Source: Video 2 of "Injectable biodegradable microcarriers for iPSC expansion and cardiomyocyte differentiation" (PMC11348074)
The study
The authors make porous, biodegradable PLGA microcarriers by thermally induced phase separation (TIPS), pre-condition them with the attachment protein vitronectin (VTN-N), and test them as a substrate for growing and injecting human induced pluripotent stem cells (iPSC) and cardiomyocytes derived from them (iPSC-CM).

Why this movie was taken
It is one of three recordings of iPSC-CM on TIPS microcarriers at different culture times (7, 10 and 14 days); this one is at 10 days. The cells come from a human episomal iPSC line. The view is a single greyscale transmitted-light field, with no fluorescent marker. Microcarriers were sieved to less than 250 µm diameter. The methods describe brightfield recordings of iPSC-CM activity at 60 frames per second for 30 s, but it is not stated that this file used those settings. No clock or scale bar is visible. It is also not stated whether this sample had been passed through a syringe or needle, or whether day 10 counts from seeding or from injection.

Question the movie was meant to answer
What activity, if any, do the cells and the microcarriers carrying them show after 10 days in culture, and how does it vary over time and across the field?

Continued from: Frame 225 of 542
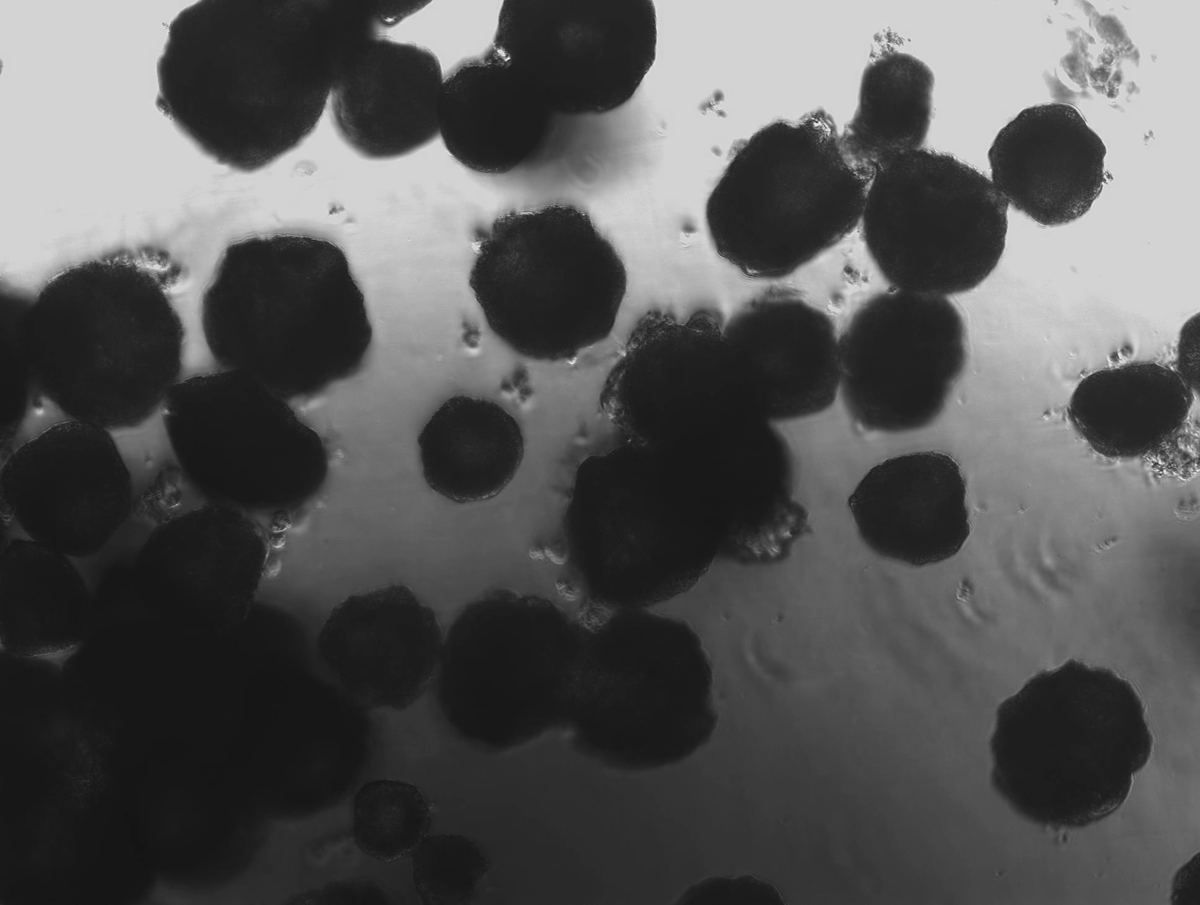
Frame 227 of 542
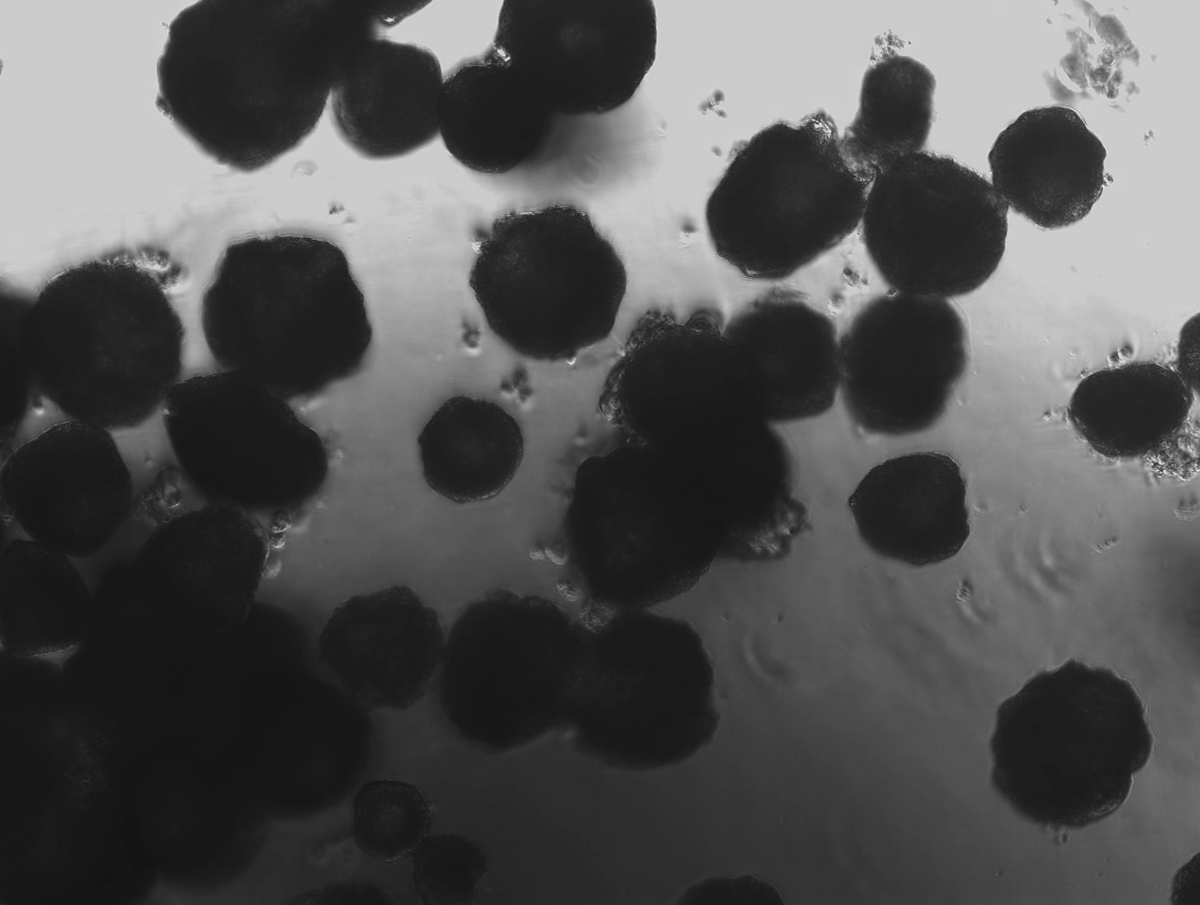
The cardiomyocytes are in the upstroke of their fourth contraction. Within two frame steps the central carrier of the upper-right group, the one attached below it, the outer neighbour and the small carrier across the tissue bridge move by nearly 2% of a carrier's diameter, toward the lower carrier and the lone one beyond it. That lone carrier moves only about a tenth as far. Calcium-triggered sarcomere shortening is the likely drive, because a stage jolt should have moved the lone carrier equally.

The lower row slides at the same time. The granular cap of the central cluster moves into the cluster, against the direction of the upper-right group, and is already close to its full travel when the other carriers are still moving. A cap that leads while carriers on two sides are drawn toward its region suggests that the contracting tissue lies there, with the carriers towed behind it.

Shared onset could still reflect electrical spread as well as towing; a lag below one frame cannot separate them.

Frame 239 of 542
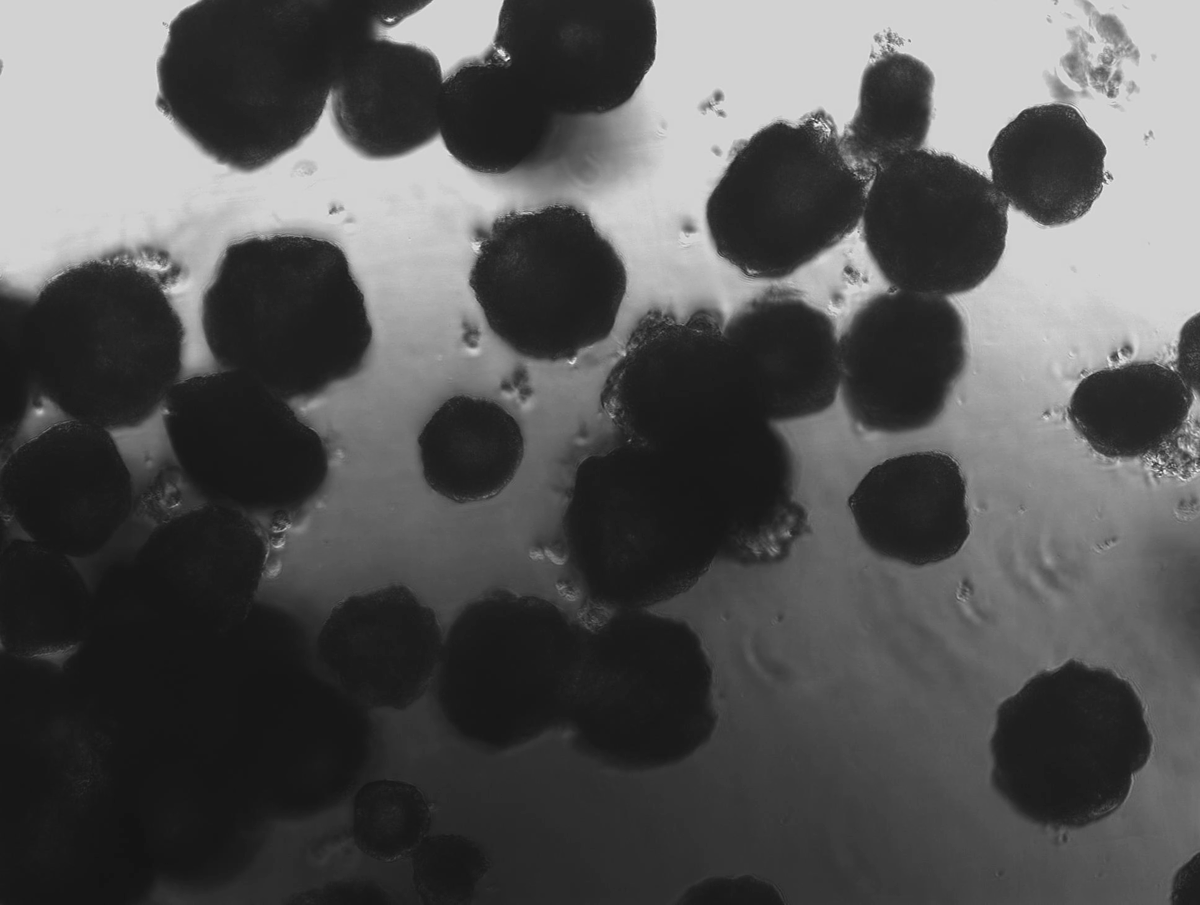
The cardiomyocytes reach the peak of this beat near frame 229 and then relax. The upper-right group is half-way back by frame 233, and by frame 239 about four-fifths of the displacement is recovered. The lower row peaks about a frame later and slides back too, while the lone carrier beneath stays nearly still.

The stroke took about four to five frames, whereas recoil is slower and has a long tail. Calcium removal, cross-bridge detachment and elastic recoil of the attachments probably set that phase. At 60 frames per second the stroke would last only about 65-85 ms, shorter than the 164-451 ms contractions measured in single iPSC-cardiomyocytes elsewhere [PMC3984432], so the file may run slower than that.

The out-of-focus carrier at the outer edge of the left-hand cluster twitches near frame 228. It coincides with the main beat here but did not in earlier cycles, so the match is probably chance.

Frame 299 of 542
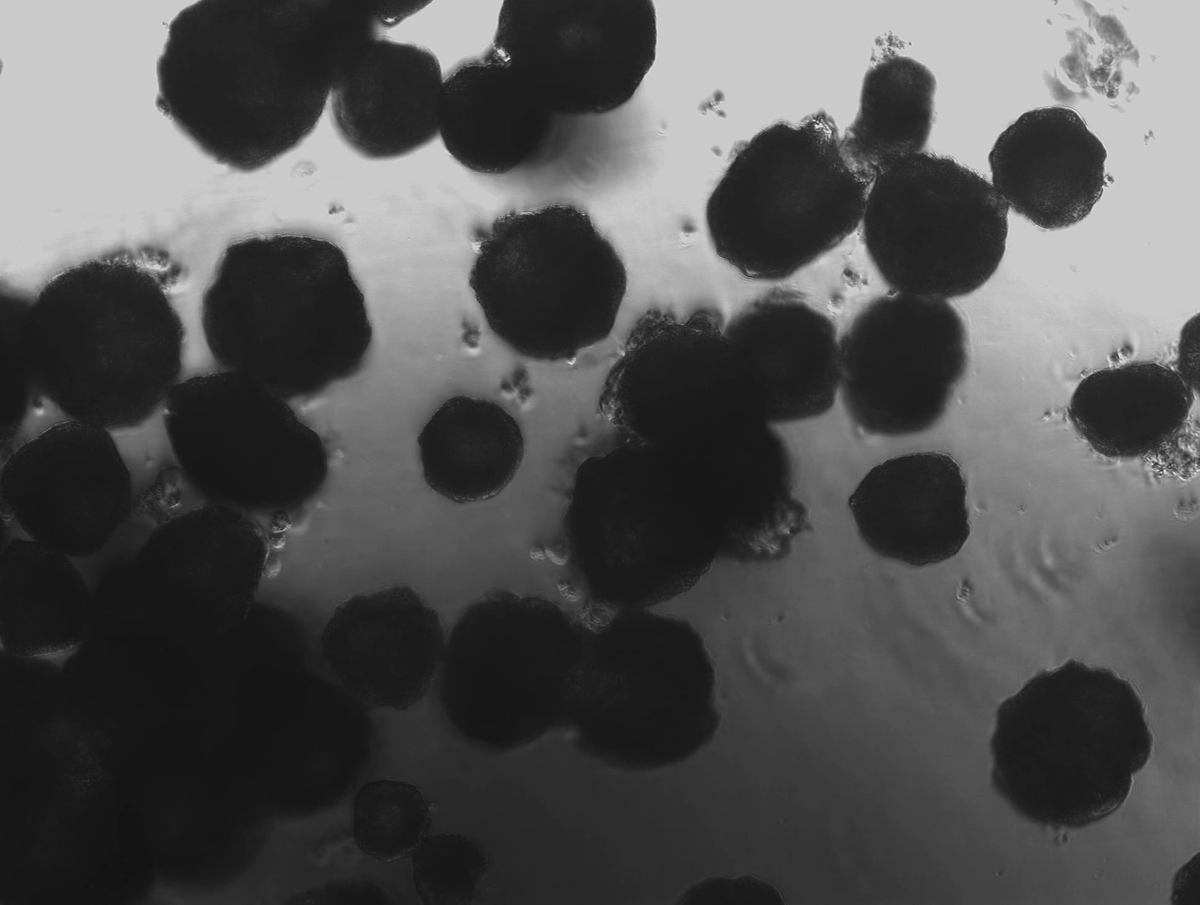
The cardiomyocytes finish relaxing, rest, and fire a fifth time. From about frame 295 the upper-right group moves again by just over 2% of a carrier's diameter along the same path and reaches its peak at frame 299. The granular cap of the central cluster and the lower row move with it, while the lone carrier beneath scarcely does. Repeating one path fits the same contractile tissue pulling against the same attachments.

Between the main beats, near frame 246, the left-hand carrier of the group and the translucent bridge shift toward each other while the central cluster and lower row do not. This local twitch resembles the one near frame 73, so the bridge probably holds cardiomyocytes with their own trigger. The left-edge carrier twitches near frame 278, again at its own time.

The main onsets since the first are about 73, 66, 78 and 70 frames apart, or 1.1-1.3 s at the unconfirmed 60 frames per second. The rhythm is steady to within some 10%, common in immature pacemaking cells.

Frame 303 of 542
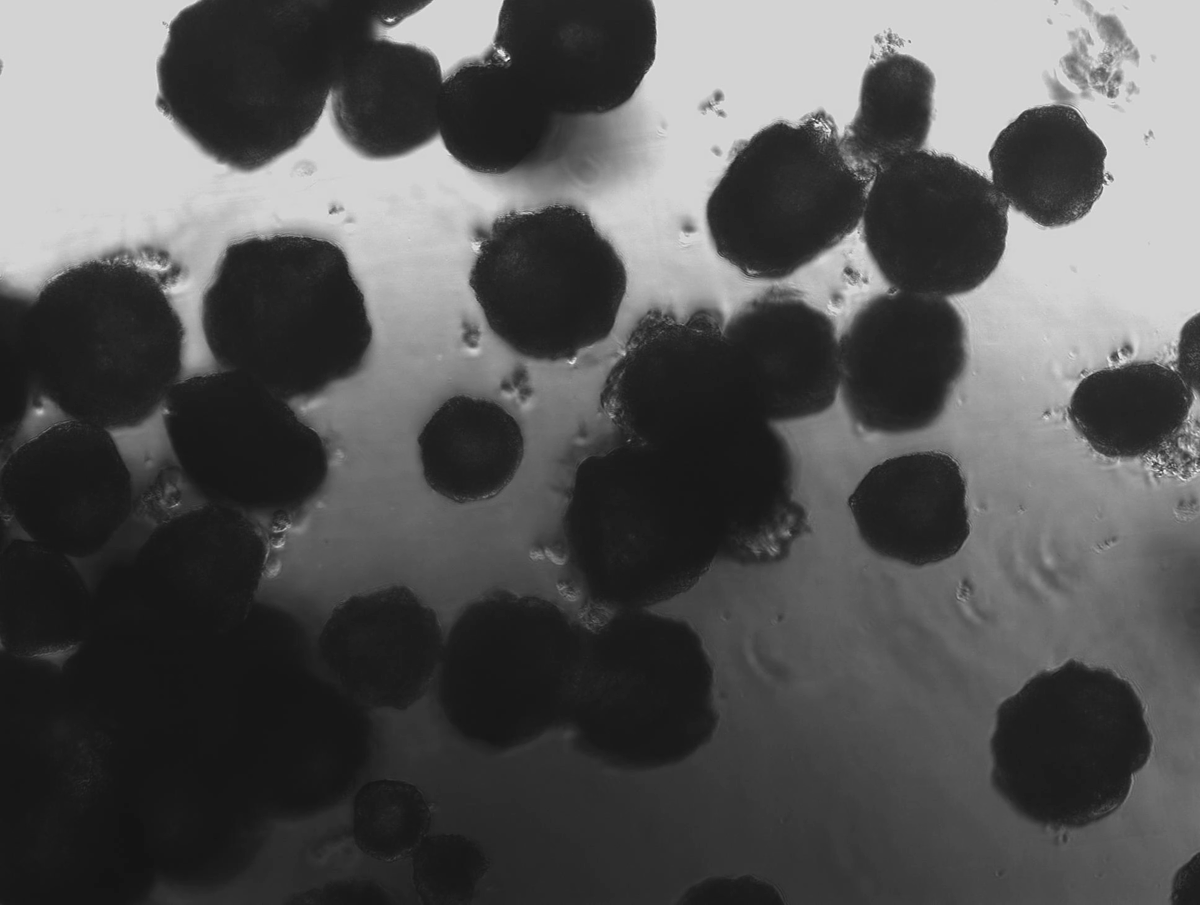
The cardiomyocytes leave the peak of the fifth beat and relax. The central carrier, the one below it, the outer neighbour and the small carrier across the tissue bridge move back together by a little over 1% of a carrier's diameter, away from the lone carrier. About half of the displacement is recovered by frame 303, as expected if calcium is being cleared, cross-bridges are detaching and stretched attachments are springing back.

The touching pair below the central cluster and its left-hand neighbour peak about one frame later and are also half-way back. The central cluster's granular cap returned ahead of both, as it led them on the way in. That order fits carriers towed by tissue near the cap and lagging through compliant attachments, although electrical spread remains possible.

Four frame steps are about 67 ms at 60 frames per second. Half-relaxation that fast would be quick for iPSC-cardiomyocytes, which supports the suspicion that the file runs slower and keeps beats per minute provisional.

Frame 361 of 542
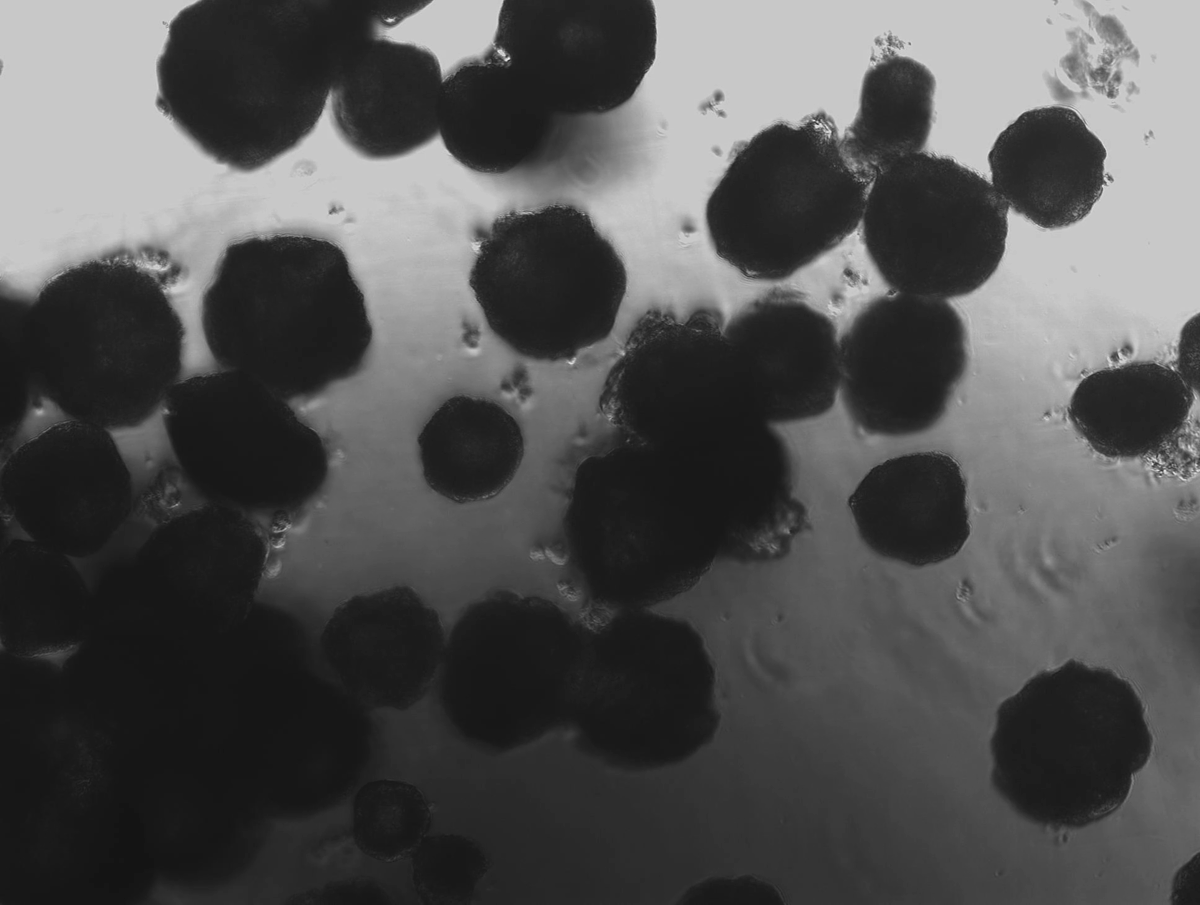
The cardiomyocytes complete their recoil, rest, and beat a sixth time. The upper-right group starts to move at about frame 357 and is at its peak, just over 2% of a carrier's diameter, at frame 361. The granular cap of the central cluster moves inward slightly ahead of it and the lower row slides with it, while the lone carrier beneath scarcely moves.

Near frame 322, between main beats, the left-hand carrier of the group and the bridge twitch locally again, about 76 frames after their last local twitch. The main beat near frame 295 had dragged this same tissue in between, apparently without resetting its timing. That argues that the bridge cells are pulled by the main beat but not electrically driven by it.

The left-edge carrier twitches near frames 316 and 356, a faster rhythm than before. The main cycle has also shortened, to about 62 frames after 78 and 70, so different patches may be speeding up for a shared reason such as temperature, though their phases remain separate.

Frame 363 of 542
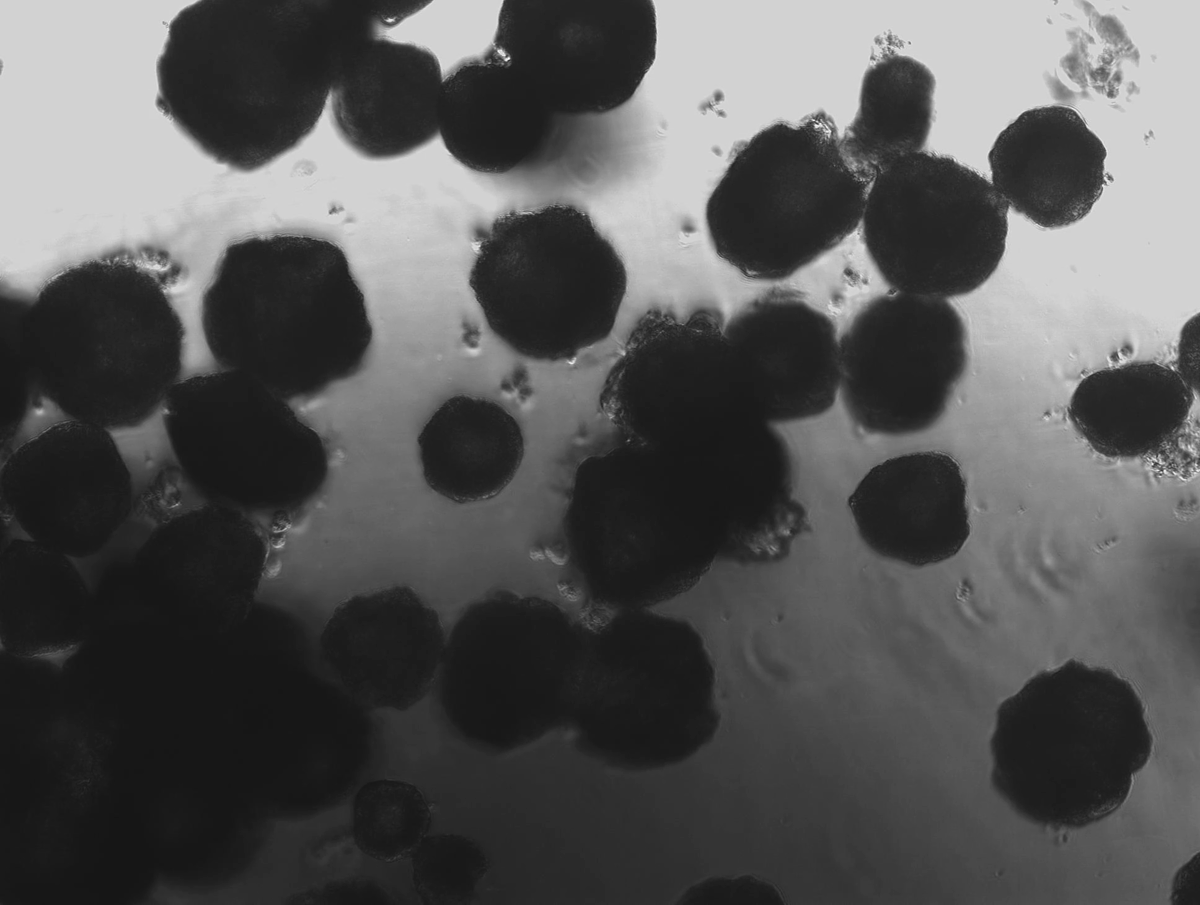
The cardiomyocytes turn from contraction to relaxation during these two frame steps. The upper-right group has already given back nearly a fifth of its displacement by frame 363. The touching pair below the central cluster and its left-hand neighbour are still at their peak, which comes at frame 362. The granular cap of the central cluster has returned furthest, about a third of its travel. The brightening covers carriers and empty medium alike, so it is illumination, not shortening.

The peak is therefore brief, with no real hold: as cytosolic calcium probably begins to fall, cross-bridge force drops below the pull of the stretched attachments. The order, cap first, upper-right group next and lower row last, fits force arising near the cap and reaching the carriers through compliant links.

The out-of-focus carrier at the left edge is also returning from its own twitch, so part of the left-hand cluster is active even though its granular cap stays seated.

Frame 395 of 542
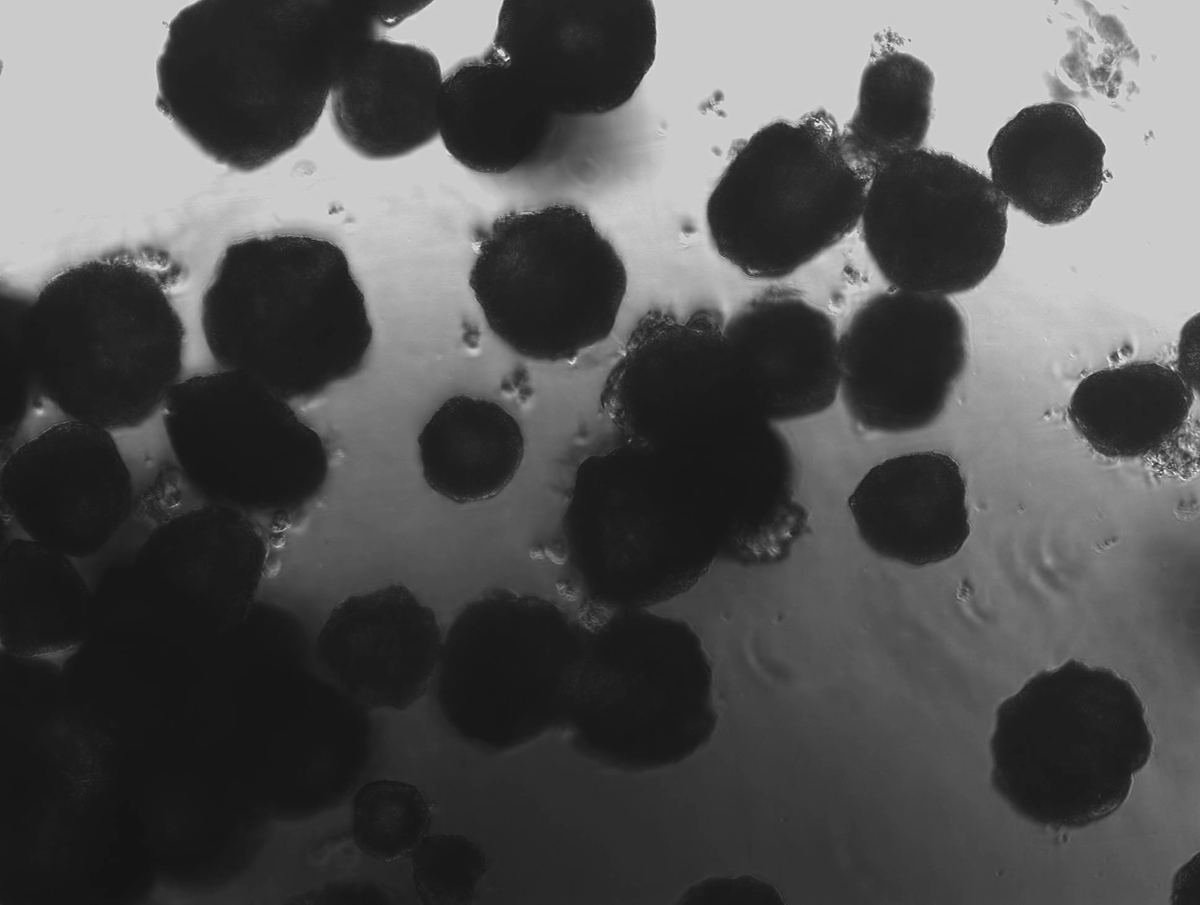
The cardiomyocytes relax early in this interval and then rest, completing the sixth beat. The upper-right group is half-way back by about frame 365 and three-quarters back by frame 368, and the lower row follows; both then creep to rest while the lone carrier beneath stays put. From onset near frame 357 the carriers are displaced by more than half their peak for only six to eight frames, so this is a brief stroke with a long tail.

As the main group rests, other tissue acts. From about frame 392 the bridge and the left-hand carrier of the upper-right group begin another local twitch, about 70 frames after their last. Main beats have come at varying times within these local cycles without disturbing them, which supports separate pacemakers. A carrier at the lower margin peaks near frame 395. The upper-margin carriers make a slow shift of less than 1% of a diameter that is greatest near frame 374 and reverses afterwards.

With main cycles of 62-78 frames so far, the next main beat would be expected around frames 419-435.

